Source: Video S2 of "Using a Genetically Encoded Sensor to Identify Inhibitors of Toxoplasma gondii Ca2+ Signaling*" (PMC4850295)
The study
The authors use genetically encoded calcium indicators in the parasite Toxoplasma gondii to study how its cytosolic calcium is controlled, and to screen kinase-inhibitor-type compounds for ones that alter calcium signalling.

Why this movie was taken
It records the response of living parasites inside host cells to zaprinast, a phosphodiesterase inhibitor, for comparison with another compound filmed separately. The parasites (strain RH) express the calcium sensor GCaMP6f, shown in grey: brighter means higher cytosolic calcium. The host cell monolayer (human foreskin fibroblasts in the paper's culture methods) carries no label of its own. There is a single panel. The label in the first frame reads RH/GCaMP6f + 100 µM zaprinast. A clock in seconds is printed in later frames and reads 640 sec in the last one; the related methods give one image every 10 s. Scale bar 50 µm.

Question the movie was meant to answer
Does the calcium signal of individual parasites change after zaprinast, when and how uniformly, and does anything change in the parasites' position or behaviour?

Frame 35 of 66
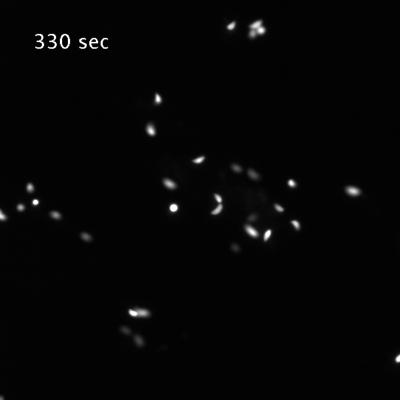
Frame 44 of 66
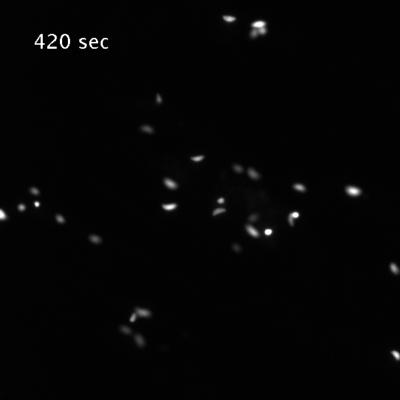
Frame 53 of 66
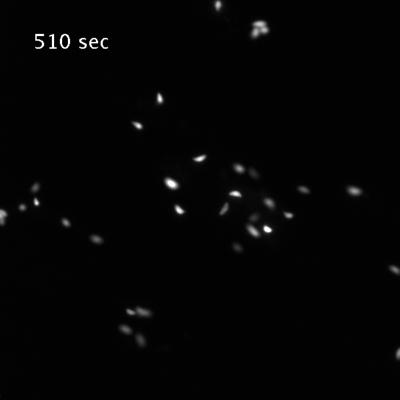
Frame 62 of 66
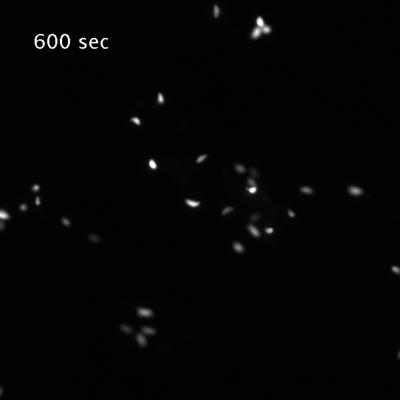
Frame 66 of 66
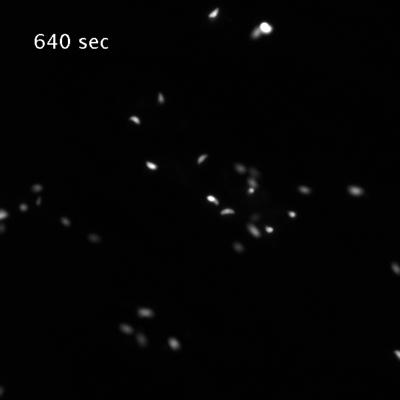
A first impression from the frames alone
A calcium climb lasting tens of seconds precedes the restart of gliding in a cell still for minutes. Seen: the cell brightens from about 470 s and saturates by 510 s with no displacement, then at 560-580 s glides about two body lengths and becomes more compact and sharper. The wait from saturation to movement (about 50 s) resembles the delay from first calcium jump to first egress. Inference: a second, spontaneous round of the same calcium-to-motor sequence, perhaps needing new adhesin secretion before traction. It is one cell, and others here move while dim or stay still while bright.

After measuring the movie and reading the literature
Calcium rise before a resting parasite moves off
In one Toxoplasma parasite that had left its vacuole, dimmed and lain still for over six minutes, the calcium signal roughly doubled in place 40-50 seconds before it moved about two body lengths, but this is one cell, and other resting cells brightened without moving away.

No rule follows from this movie: still parasites did not start moving more often after calcium rises (3 of 79 still cell-frames after a rise, 15 of 608 without; p 0.45), and nothing labels the host membrane, the vacuole or secretion. What remains is one well-measured event.

Toxoplasma raises cytosolic calcium before leaving its host and quenches it on entering another. The parasite in question left a two-cell vacuole 110-140 s into the zaprinast movie, fell from saturation to half or less within about 20 s, and froze about 9 um away. It kept its pose until 540 s, moving only with the stage. Three small calcium peaks led to nothing. From 470 s its signal climbed, saturating from 500 s and roughly doubling with almost no change in outline, so refocusing is unlikely. The first step came at 550 s. It then travelled about 14 um, at up to 0.6 um/s, and only then became compact and sharp. The first reader's description therefore holds.

The cause is untested. The quench, the stillness and an outline matching a certainly intracellular parasite before the drug acted (2.7 x 4.5 px) suggest that it lay inside a host cell and then moved out. It may have entered a new cell or never have left the old fibroblast. Outline is a weak marker: it correlates with step size (rho -0.48, p 0.03) but not with net displacement (p 0.37). Of six dim still parasites, this one moved off and five did not. One neighbour rose 1.86-fold at the same time and stayed. Coincidence is a serious rival, at about 30%. 'Spontaneous' is doubtful with the drug presumably present, and a wait for adhesin secretion cannot be examined.

The other movies do not help: the first is too short, and in the third a different compound blocks egress. The source paper reports calcium peaks before first egress (Fig. 1), shows another vacuole of this movie to 240 s and blanks parasites after egress (Fig. 6); I found no mention of the restart. The nearest paper, PMC6152992, showed calcium quenching on invasion, and exit from the new cell when protein kinase A is lost; no parental parasite of 20 exited in ten minutes. New here is at most one parasite with intact kinase genes that dimmed, rested, brightened and moved off under a phosphodiesterase inhibitor.

A deciding experiment would follow many treated parasites with a ratiometric calcium sensor and host and vacuole membrane markers.

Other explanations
1. Coincidence between common calcium fluctuations and an unrelated start (about 30%). For: the failed enrichment; (240,168) rose 1.86x at the same time and stayed; three earlier target peaks led to nothing. Against: the final rise is the target's largest and only sustained one while still.
2. Extracellular parasite resting out of focus, calcium then triggering gliding (about 20%). For: calcium activates motility; wide outlines also occur in mobile cells. Against: quench together with stillness. It cannot be excluded.
3. Refocusing or lift-off (about 5%) for the 470-540 s brightening. For: the cell sharpens when it moves, fitted widths shrink slightly (2.7 to 2.5 px). Against: signal doubles before any such change.
A need for new adhesin secretion during the wait is untestable here. 'Spontaneous' is not supported: the drug is presumably still present.

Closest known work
Nearest: PMC6152992 (opened, passages). Same: GCaMP6 in Toxoplasma, quench to 20-40% of maximum in 10-20 s on invasion; PKAc1-depleted parasites then exit the new cell (mean host collapse about 200 s), those exiting having higher calcium; 0 of 20 parental parasites in 10 min. Different: mutant without drug, markers present. Left as new: one RH/GCaMP6f parasite under zaprinast that dims, rests over six minutes, brightens and moves off; re-entry unproven.
PMC4850295 (source, opened): calcium before first egress only.
PMC9436145 (opened, passages): pcr2 mutant moves fitfully and wild-type tracks also pause; no calcium at restarts in passages read.
PMC4636360 (opened, passages): CDPK3-MyoA phosphorylation speeds motility initiation; population level.
PMC9624417 (abstract only): calcium-cGMP feedback in egress.

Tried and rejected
Refocusing as cause of the 470-540 s rise: unlikely. Bleaching or display scaling: other still cells fall or stay flat at 470-540 s. Stage drift: small and shared. General rule: tested, not supported. Earlier statement that reference cells (351,190) and (250,231) 'never left' their vacuoles: withdrawn; the first shifted about 12 px at 150-180 s, and the second came from a vacuole that opened. I now use the pre-drug width instead. Right-edge cell at frame 65: cut by the border, cannot be judged. Jump near (225,199) at frame 53: several mobile cells, discarded. Positive correlation with two still neighbours (0.87, 0.83) and negative with others: short smooth trends, weak.

